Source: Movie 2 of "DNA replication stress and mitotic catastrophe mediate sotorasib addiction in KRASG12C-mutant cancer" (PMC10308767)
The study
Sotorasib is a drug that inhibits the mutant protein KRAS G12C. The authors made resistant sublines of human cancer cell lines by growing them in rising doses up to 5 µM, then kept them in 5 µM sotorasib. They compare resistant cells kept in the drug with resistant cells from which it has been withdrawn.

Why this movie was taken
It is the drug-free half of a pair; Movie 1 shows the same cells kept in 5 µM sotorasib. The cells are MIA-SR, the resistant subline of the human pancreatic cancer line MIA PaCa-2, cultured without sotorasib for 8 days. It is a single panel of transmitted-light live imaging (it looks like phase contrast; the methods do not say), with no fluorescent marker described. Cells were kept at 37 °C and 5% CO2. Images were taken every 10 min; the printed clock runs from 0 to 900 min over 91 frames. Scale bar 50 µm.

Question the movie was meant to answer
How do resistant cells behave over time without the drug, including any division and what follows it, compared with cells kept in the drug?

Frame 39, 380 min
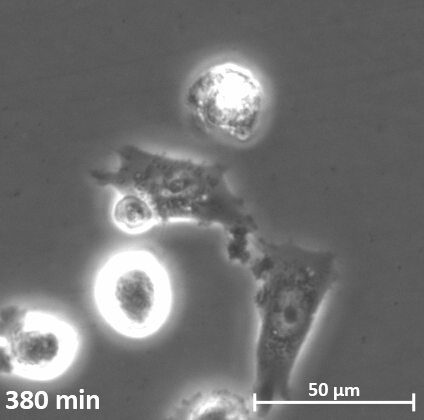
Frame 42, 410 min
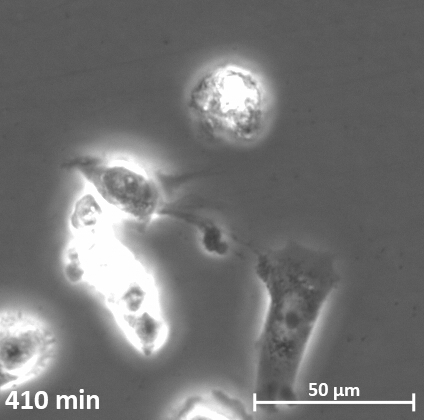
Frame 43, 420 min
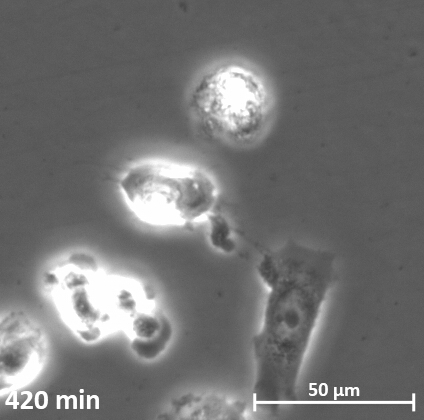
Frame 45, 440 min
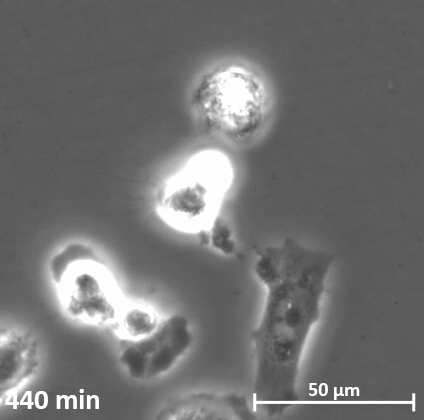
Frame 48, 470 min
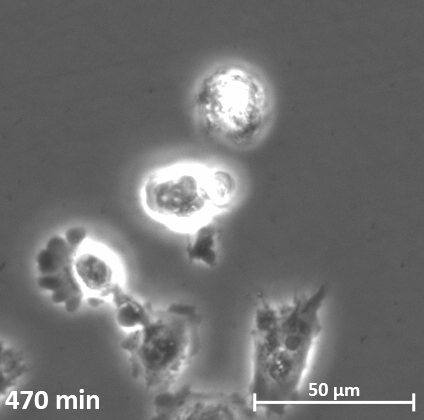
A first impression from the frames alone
The surviving pair does not regain clear interphase-like nuclei for about eight hours after an unusually fast mitosis. Frames show the flat neighbour fully rounded at 380 min and furrowed by 400 min, against roughly 100 min from full rounding to furrow in the first cell. The first pair shows pale nuclei with distinct nucleoli about 2 h after birth. The fast pair instead shows shifting dark lobes split by bright clefts from about 600 to 900 min, with no convincing smooth nucleus in the sampled frames. The notes attribute the lobes to ruffles or vacuoles. Inference: such material could simply hide a normal nucleus, but premature anaphase giving lobed, multiple or micronucleated nuclei would link the short mitosis to the odd interiors. That would mean the cells that stay spread are not necessarily normal. Ten-minute sampling and phase glare limit both the timing and the nuclear call.

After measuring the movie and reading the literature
Quick division, then untidy-looking cell interiors
One drug-deprived cancer cell divided faster than five others filmed (though possibly at a normal pace for human cells), and one of its two daughters then showed a lobed-looking interior for hours, but this unlabelled movie cannot show whether any nucleus is abnormal or whether the quick division had anything to do with it.

What this movie cannot test comes first: without a DNA or envelope marker no nucleus can be called normal or abnormal, and with 10-min sampling and a bright halo chromosome alignment before anaphase cannot be seen. The proposed cause is therefore untested.

The timing holds. The flat neighbour is spread at 370 min, round at 380 and 390, and split at 400, so rounding to furrow took 10-30 min. The first cell took 90-110 min, a drug-kept MIA-SR cell 50-70 min, and three H23-SR cells about 100 min or more. It is the shortest of six, but only one of two in its own line and condition. It is quick only in this company: half of control HCT cells furrow 22-26 min after envelope breakdown, and rounding begins 5-10 min before breakdown. The paper itself reports prolonged mitosis.

The interiors are partly as described, in one of two daughters. The right one shows dark lobes, one with a bright-centred ring, divided by shifting bright clefts through 590-900 min, never one smooth oval. The left one has a plausible oval nucleus at some later frames. All four comparison daughters show a nucleus by about 2-4 h, but none can be compared beyond about 250-310 min of age. Texture at fixed centres is higher in the fast pair (19-21 against 11-16). When the disc may move or change size the ranges overlap, and in one setting a first-pair daughter exceeds the left fast daughter.

The mother already had lobes, clefts and a ring inside a clear rim before dividing, although her texture was lower than her daughters', so inheritance explains only part. A drug-kept daughter carries a bright cleft for hours.

The source paper already reports micronuclei and multilobulated nuclei after withdrawal. A truly abnormal right daughter would be an instance of that. What is left as new is only this unarrowed lineage, at the edge of Fig. 4D. Checkpoint inhibition can shorten mitosis and is linked to misshapen nuclei, but nothing here shows checkpoint loss.

I judge obscured or coarsely textured nuclei after a possibly ordinary mitosis most likely (53%), real withdrawal-type nuclear damage unrelated to duration close behind (40%), and premature anaphase unlikely (6%). The useful residue is modest: a daughter that stays spread should not be scored as normal without a DNA marker.

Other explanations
(1) Truly lobed, multi- or micronucleated nucleus from drug-withdrawal damage, independent of mitotic length: about 40%, for the right daughter (1 of 2) rather than the pair. For: discrete lasting lobes; the paper's DAPI counts, read by eye from plots: micronuclei about 17% vs 5% and non-mononucleated about 26% vs 6% without/with drug in Fig. 4E-F, and about 33% vs 9% and 39% vs 22% in Fig. 5C-D. Against: no DNA marker; most nuclei in those panels look single; the drug-kept baseline is itself up to 22%; lobes change frame to frame.
(2) The first reader's link, weak checkpoint giving premature anaphase and hence abnormal nuclei: about 6%. For: Mps1 inhibition shortens NEB-to-furrow to about 10 min and MPS1/Aurora B inhibition is treated as giving micronucleated/misshapen nuclei. Against: one lineage; bracket includes control values; alignment hidden by halo; only 1 of 2 drug-free MIA-SR mitoses was short; the paper states prolonged mitosis.
(3) Frame loss, splice or drift: about 1%; printed clock steps by 10 min and the near-duplicate scan flagged none. Focus and phase halo belong to the main explanation.

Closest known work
Nearest: PMC10308767 (opened): same cells and condition, multilobulated and micronucleated nuclei after withdrawal. Left as new: only that one unarrowed lineage combined a short rounding time with an odd interior in one daughter; no tested link. PMC2858645 (opened): Mps1 inhibition speeds NEB-to-furrow from 22-26 to about 10 min in HCT; its controls overlap this cell. PMC4562906 (opened): RasV12 multinucleation mostly through failed mitoses, by cytokinesis failure after normal-length mitosis or by prolonged arrest and slippage; not short mitosis. PMC7063569 (opened): Ras-ERK speeds rounding; not later nuclear shape. PMC8035210 (passages opened): newborn cells with nuclear atypia tracked in labelled RPE1; MPS1/Aurora B inhibition speeds exit and gives micronucleated/misshapen nuclei. PMC9684561 (opened; no match for mitotic or micronuclear terms) and PMC6497655 (abstract only): MEK-inhibitor addiction.

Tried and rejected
Rejected 'unusually fast' as an absolute statement; kept as 1 of 6 within the paper. Rejected 'pair without clear nuclei for eight hours': left daughter ambiguous, and no age-matched control late. Texture: fixed discs separate the pairs, shifted and resized discs do not cleanly. Centres were hand-picked, on clear nuclei in the controls but on the cell middle in the fast pair, which exaggerates the contrast. Looked for a metaphase plate or lagging mass at 380-400 min: hidden by halo; a T-shaped dark mass in the upper daughter at 430-440 min could be chromatin or a bleb. Searches for RAS/ERK shortening mitosis and MIA PaCa-2 mitotic time gave no direct match. Not timed: cells already round at the start or at the field edge.

